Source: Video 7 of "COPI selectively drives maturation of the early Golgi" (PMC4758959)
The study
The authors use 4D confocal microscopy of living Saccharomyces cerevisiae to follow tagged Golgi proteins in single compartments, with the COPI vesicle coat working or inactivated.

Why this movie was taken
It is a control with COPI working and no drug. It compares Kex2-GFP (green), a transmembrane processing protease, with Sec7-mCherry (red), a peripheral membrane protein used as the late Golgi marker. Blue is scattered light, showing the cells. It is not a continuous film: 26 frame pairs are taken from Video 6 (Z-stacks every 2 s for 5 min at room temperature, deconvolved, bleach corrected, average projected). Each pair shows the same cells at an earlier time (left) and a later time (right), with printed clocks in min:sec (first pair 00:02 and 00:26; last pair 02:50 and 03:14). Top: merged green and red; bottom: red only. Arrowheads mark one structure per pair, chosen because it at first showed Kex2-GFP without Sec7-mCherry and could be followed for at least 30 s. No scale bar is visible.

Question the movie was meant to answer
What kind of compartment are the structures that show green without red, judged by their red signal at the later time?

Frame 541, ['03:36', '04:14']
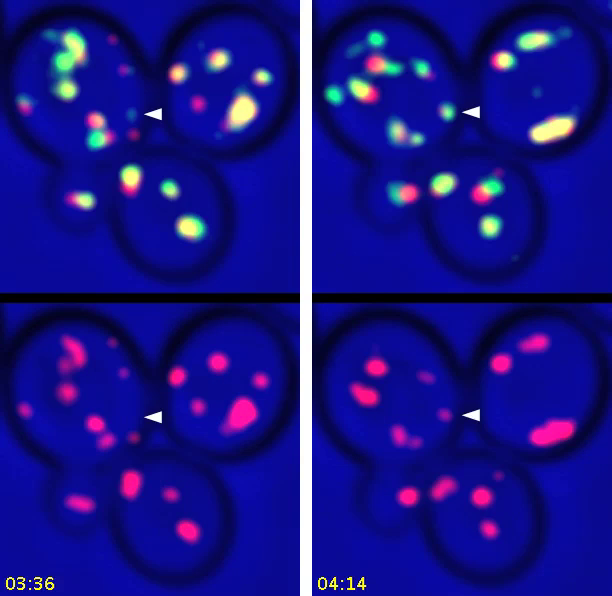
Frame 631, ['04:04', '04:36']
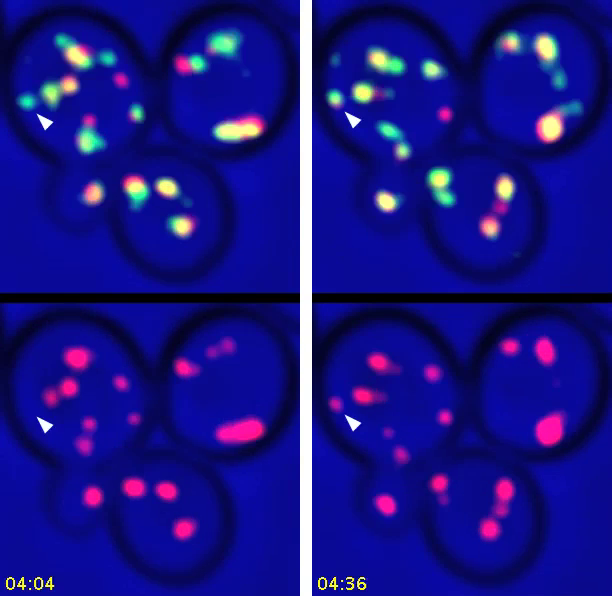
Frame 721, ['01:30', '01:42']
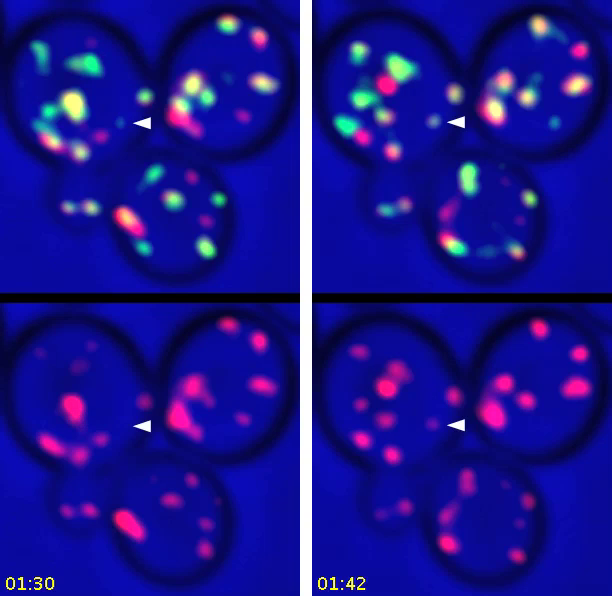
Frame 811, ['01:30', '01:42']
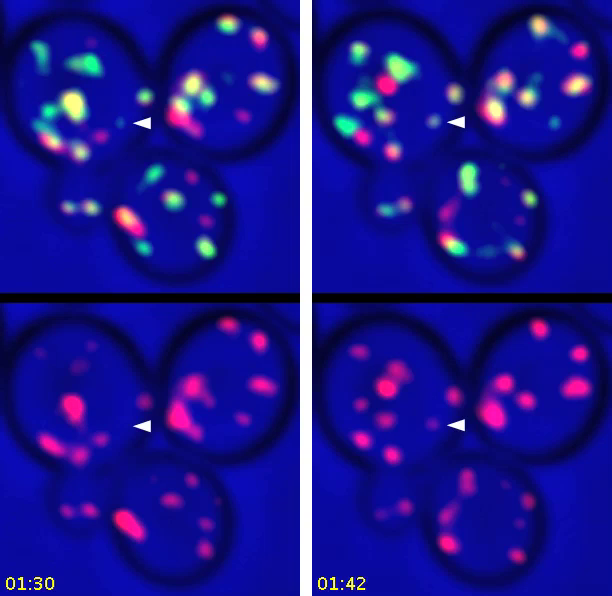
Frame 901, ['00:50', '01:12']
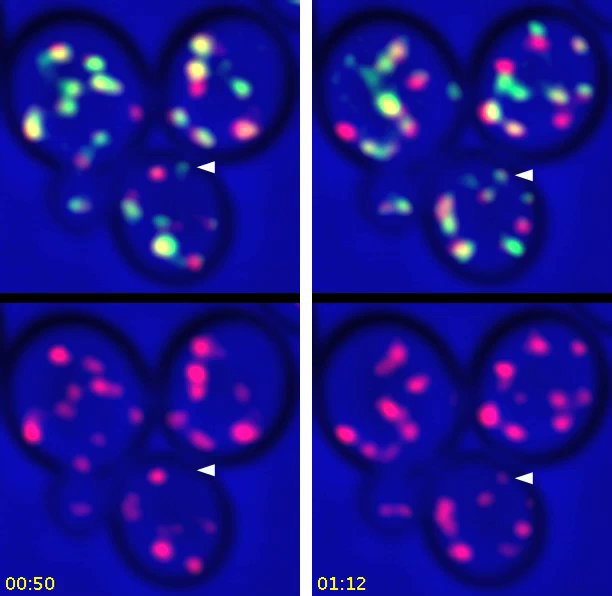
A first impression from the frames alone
The bud's Golgi may run as a one-cisterna relay, with a new Kex2 compartment appearing beside the old Sec7 one about once a minute. Seen: the bud's dominant late-Golgi body carries both proteins at 02:50, is a Sec7/Kex2 side-by-side doublet at 03:14-03:16, a single dual-labelled body at 03:46 and 04:04, a doublet again at 04:14, and a single dual-labelled body at 04:36. Inference: the older half may lose Kex2 to a new neighbour, which then recruits Sec7 as the old half dissolves, so the bud would show successive generations without the crowding of the mother. Alternatives are repeated separation and re-fusion of the same two membranes, or rotation of one two-domain body. Note 13 already allows fusion near 03:42. Only about two cycles are sampled.

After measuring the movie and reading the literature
Bud Golgi doublets fit ordinary overlapping maturation
In one small yeast bud a two-protein Golgi spot twice resolved into touching red and green halves and closed up again, but the full recording shows irregular timing, often more than one Golgi body, and, both times, a red half that rejoined the green one before it had faded away.

The decisive tests, unprojected volumes, photoconverted Kex2 and many small buds, could not be run. What follows concerns one bud in one recording. Video 7 is cut from Video 6, which is continuous at 2 s, so the first reader's sparse sequence could be filled in.

Seen: the bud's late-Golgi body resolves into a Sec7/Kex2 doublet twice, at about 3:10-3:40 and 4:14-4:24, and closes up both times. Crosstalk is small and was subtracted; late frames are clipped.

The relay is only partly supported. In one of the two doublets the Kex2 half gains Sec7 while touching the old body, from 24 to 218 units between 3:18 and 3:32, and bud Sec7 rises by about 24%. That counts against mere touching of unchanged bodies. Yet in neither doublet does the old half disappear first. In the first it keeps roughly half the fitted Sec7 at merger. In the second it stays at 695-874 units and travels within about six seconds onto a Kex2 body that carried little Sec7; a fit-free peak shows the same movement. Bud Sec7 then stays flat.

Earlier, the bud held 1.5-2 Sec7 peaks on average from 30 to 180 s. Three Sec7-only bodies there did weaken while still separate, two of them 9-26 pixels from a Kex2 peak and one 21-33 pixels away. The last was followed from its dual-labelled stage, though at its end the red reached towards the green chain, so merging is not excluded. Sec7-only onsets are 26-72 s apart; the final interval is about 60 s, but there is no steady beat through the film.

In three of three larger cells, Kex2-only spots are about as close to Sec7-only spots as in time-shifted controls, while the method detects colocalisation. The bud shows an excess at one threshold and not clearly at another.

The best reading is ordinary maturation of one to three overlapping late cisternae, with neighbours that touch and coalesce or overlap in projection. The source paper reports Kex2 leading Sec7 by 5-20 s on arrival and departure, and its Fig. 12 postulates Kex2 recycling from older to younger cisternae. Fig. 11 plots other cisternae, and its supplement shows the bud doublet without comment. Segregated zones within one yeast cisterna are also in print. What is left is a weak lead: contact and re-merging twice in one bud, cause and membrane continuity untested.

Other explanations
(a) Contact relay, with handover to a touching newcomer and the old body dissolving: about 13%. For: Sec7 gain in doublet 1 (1 of 2), rising bud Sec7, strict-threshold proximity, and two earlier Sec7-only bodies that faded 9-26 px from a Kex2 peak. Against: the old half had not disappeared before merging in 2 of 2 doublets, stayed near full strength in doublet 2, and onsets are irregular.
(b) Two membranes parting and re-fusing, or two zones of one cisterna parting and mixing: about 14% as the whole story, and a likely part of doublet 2. For: fitted Kex2 is similar before and after it shifts off the red body (575, 567, 582 at 4:10-4:14; 433 at 4:16; 577 at 4:18) and the halves reunite without Sec7 loss. Segregated zones in continuous membrane are documented for other markers. Against: doublet 1 changed content. The Kex2 dip lies near the noise.
(c) Rotation or z-overlap only: about 2% for everything. Against: separations to about 20 px and multi-part shapes. Overlap is not excluded for either merger.
(d) Bleed-through, clipping or channel lag: about 1%. Crosstalk was measured and subtracted, and states last many frames.

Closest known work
Nearest: PMC4758959 (source; passages and Figs 10-12 opened): same recording, same Kex2-then-Sec7 offset, and the older-to-younger Kex2 recycling hypothesis. It does not discuss touching successive bodies in the bud.
PMC6504898 (Kurokawa 2019; passages opened): segregated early and late zones that mix in maturing yeast cisternae, continuous membrane by live CLEM; other marker pairs, no bud relay.
PMC6703704 (Tojima 2019; passages opened): segregated earlier and later markers on one TGN cisterna; no successive bodies in a bud.
PMC5047698 (Ishii 2016; passages opened): segregated domains in maturing cisternae; earlier Golgi markers.
PMC10950332 (Tojima 2024; passages opened): ERGIC-to-TGN map; the passages returned concern contact with ER exit sites.
PMC12458367 (abstract opening only): late AP-1/Ent5 intra-Golgi recycling.
McDonold and Fromme 2014 (cited by the source) was not opened.
Left as new: only the contact and re-merging of the two bodies in one bud, twice, mechanism unknown.

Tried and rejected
Whole-bud Sec7 totals: no fall at either merger, and a rise at the first; they cannot separate exchange, recruitment and overlap. Two-body fits in single-body stages are unstable (labels swap), so only resolved frames and their approach are interpreted; doublet 2 was rechecked without a fit. The first time-shift null for the bud lacked counts and was rerun at two thresholds. A steady one-minute beat through the film is not supported, although the final two intervals are near a minute. Video 8 is not testable. Searches for fusion of late Golgi bodies and for bud inheritance gave no direct match in the results returned.

